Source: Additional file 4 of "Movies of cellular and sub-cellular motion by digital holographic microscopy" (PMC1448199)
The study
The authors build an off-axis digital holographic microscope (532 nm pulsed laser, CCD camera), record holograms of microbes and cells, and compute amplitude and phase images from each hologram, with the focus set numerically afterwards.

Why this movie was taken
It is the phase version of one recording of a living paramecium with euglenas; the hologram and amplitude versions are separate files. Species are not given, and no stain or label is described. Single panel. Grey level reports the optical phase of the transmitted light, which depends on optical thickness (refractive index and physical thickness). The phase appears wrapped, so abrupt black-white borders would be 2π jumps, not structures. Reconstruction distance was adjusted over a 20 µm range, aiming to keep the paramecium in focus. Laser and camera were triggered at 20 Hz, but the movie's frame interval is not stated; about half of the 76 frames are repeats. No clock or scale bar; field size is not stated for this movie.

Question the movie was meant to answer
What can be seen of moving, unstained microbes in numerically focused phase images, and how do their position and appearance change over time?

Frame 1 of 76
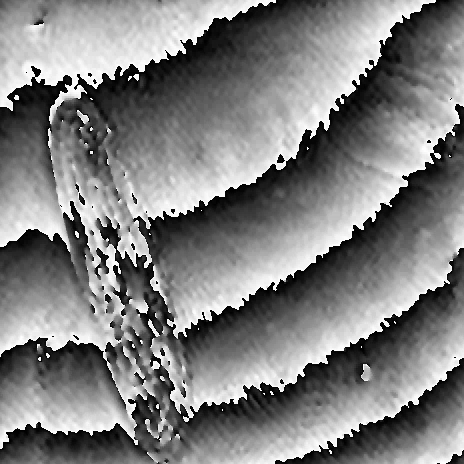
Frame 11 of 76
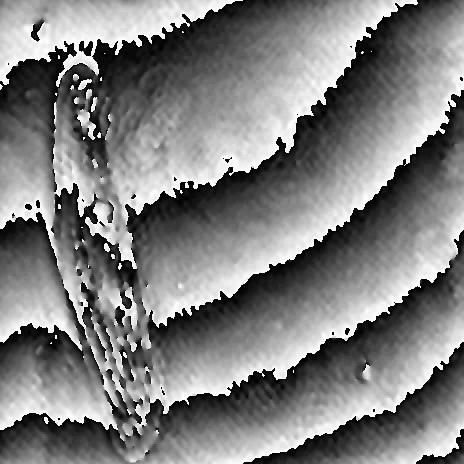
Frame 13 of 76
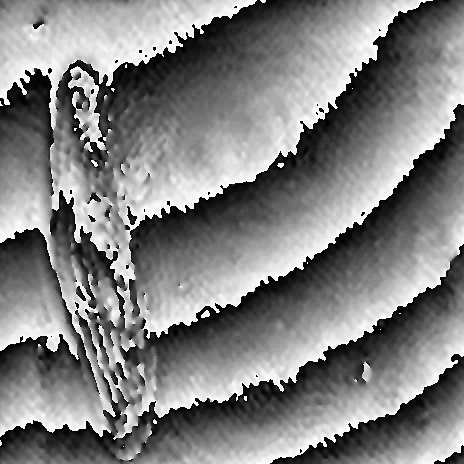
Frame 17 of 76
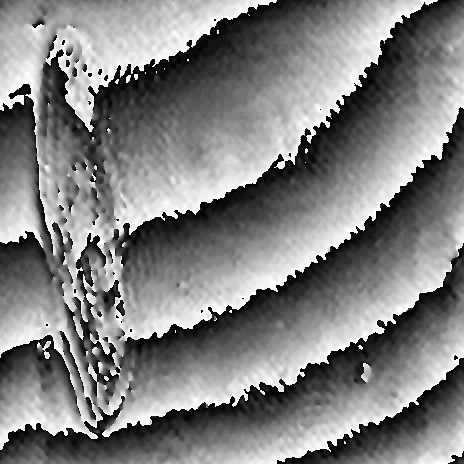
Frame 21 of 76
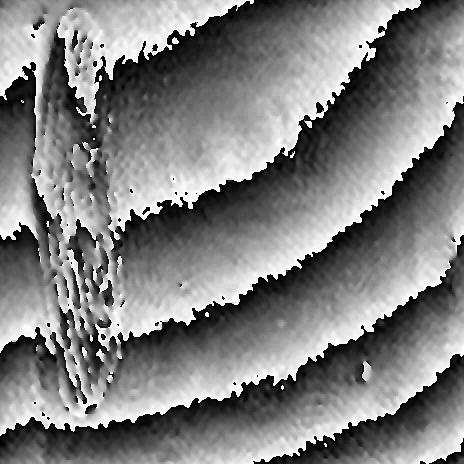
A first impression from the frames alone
Backing up is roughly ten times larger per recorded step than forward swimming, so the initial advance looks like a slow glide. Seen: over about fifteen distinct images the front advances by only about a quarter to a third of a body length, near 2% per step. It then retreats by about a fifth and then over a quarter of a body length in two consecutive steps. Known: in free-swimming paramecia, forward and backward speeds are of similar order, so a tenfold asymmetry is not expected from ciliary reversal alone. Inference: the forward phase may be restrained, for example by creeping along a surface, feeding-type slow swimming, confinement under the coverslip or motion partly along the optical axis; reversal then releases full ciliary thrust. Skipped holograms at frames 31-35 are the main competing explanation.

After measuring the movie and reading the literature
Paramecium creeps forward, then backs away much faster
One paramecium inched forward at about 2% of its length per recorded image, then backed away at 22-30% per image; the slow advance resembles known sliding along glass and the retreat an ordinary avoiding reaction, but surface contact and the time between images were not measured.

Two tests this story needs could not be made: the cell's contact with the glass was not measurable, and the files carry no times. The cause is therefore untested, and everything below rests on one cell and one reversal.

That cell does two very different things. For about fifteen images it creeps, blunt end first. It nearly pauses for one interval, then backs out in three large steps and swings its front end around. The movie contains 38 distinct images, each shown twice. Forward steps average 9-13 pixels, net 8-10, about 2-2.6% of a 408-pixel body, ranging from 1 to 21. Reverse steps are 90, 110 and 122 pixels, or 22-30%. The first reader's observation holds: roughly tenfold against the mean, four- to sixfold against the fastest creeping.

Were images skipped at the reversal? Free particles were tried as a clock and do not settle it. From frame 31 to 35 four particles moved 3-6 pixels, somewhat more than usual, while one beside the cell moved about 15 and a weakly detected one about 11. A uniform gap should move all alike, and a retreating cell drags water, but a several-fold gap is not excluded. Neighbouring organisms also change place then. Background phase proved no clock.

Movement along the optical axis explains little. The outline stays within 402-410 pixels in frames 9-21 and 33, although frame 31 may show a slightly shorter one, allowing a tilt at the turn.

The slow advance stands better than the ratio. If 20 Hz is the fastest recording rate and a pixel is about 0.35 micrometres, both unverified for this movie, the cell crept at no more than about 55 micrometres per second, skipped images or not. Free paramecia swim at 500-1000 (PMC9946239), whereas Paramecium caudatum sliding on glass moves at 82 (PMC6284593). The retreat, at most 630-850, is within the range of swimming speeds, and stop-back-turn is the classical avoiding reaction (PMC10206458). Restraint by a surface is thus the likeliest reading, at about even odds; slow feeding behaviour would look the same.

The source paper reports no speeds or reversals, and no figure shows this recording. It says focus was adjusted, yet the posted amplitude movie matches one distance in all 38 images. The three other movies opened give no independent repeat. This is a real but single measurement of familiar behaviour; a timed recording with depth would settle it.

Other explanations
1. SKIPPED HOLOGRAMS at 31-37 (about 25% that gaps explain most of the ratio; a several-fold gap is not excluded). For: large neighbours change together (one leaves the bottom edge, one appears at right only in 33, one at top from 35); background phase steps are among the largest there (1.07, -0.84 rad); P1, P2 and P6 moved 7-9 px in 31-33 against 2.1 px rms usually. In the later fast burst (frames 49-57), P5 and P7 tracks also show steps of 6-10 px, though detections are weak. Against: P3, P4, P5 and P7 moved only 0.7-3.9 px at 31-33; P1 lies beside the retreating cell, so flow can move it; P8, the cleanest track, moved at most 2.3 px per step during frames 49-57 while the cell tip jumped by up to ~200 px. Background phase does not grow with lag and is no clock. The particle test is inconclusive. This rival would shrink the ratio but not remove the slow advance.
2. FEEDING-TYPE OR THIGMOTACTIC SLOW SWIMMING or confinement, without the published sliding mechanism (~18%). Fits the same images; thigmotactic stalling is described in PMC8208649. Not separable here.
3. METHYLCELLULOSE (~4%): would slow both directions, so cannot make the asymmetry alone; the text mentions it with the higher-magnification movies, wording ambiguous. It could help explain the slow advance.
4. MOTION ALONG THE OPTICAL AXIS (~3%): length stays 402-410 px in frames 9-21 and 33, so a nearly end-on run hiding a tenfold speed does not fit; the possible shorter outline in frame 31 leaves room for tilt at the turn only.

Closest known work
NEAREST: PMC6284593 (opened): P. caudatum slides on glass at 81.9 um/s against 948.9 um/s in bulk. Same: a roughly tenfold slow forward movement. Differs: compares sliding with bulk forward swimming. Left as new: only sliding-like advance and backing compared within one cell, here n = 1, contact untested.
PMC9946239 (opened): free cells, median 472 forward and 370 um/s backward. Same: reversal; differs: no tenfold asymmetry.
PMC10206458 (opened): avoiding reactions at pillars: stop, back, reorient. Same sequence; no such speed contrast in the passages read.
PMC8208649 (opened): review of avoiding reaction and thigmotaxis.
PMC4541324 (opened): thin films give more turning; swimming speeds there not reduced, which speaks against simple confinement as the cause of slowness.
PMC4052044 (opened): backing in a capillary; no speed found in the passage read.

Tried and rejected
Background phase as a clock: no growth with lag, uninformative. Hologram brightness: varies between pulses, no link to step size seen. Particles as a clock: inconclusive once P1 and P6 are counted with the four better particles; the ordinary-scatter baseline in a check did not include P1, P6 or P7, and P1 also moved ~5 px per step early on beside the gliding cell. Late P3 tracks run into the cell and were dropped. Depth by refocusing: published images were reproduced but cell focus metrics were flat (min/max 0.86-0.96). First reconstruction match without lateral shift gave false distances, replaced by checks.

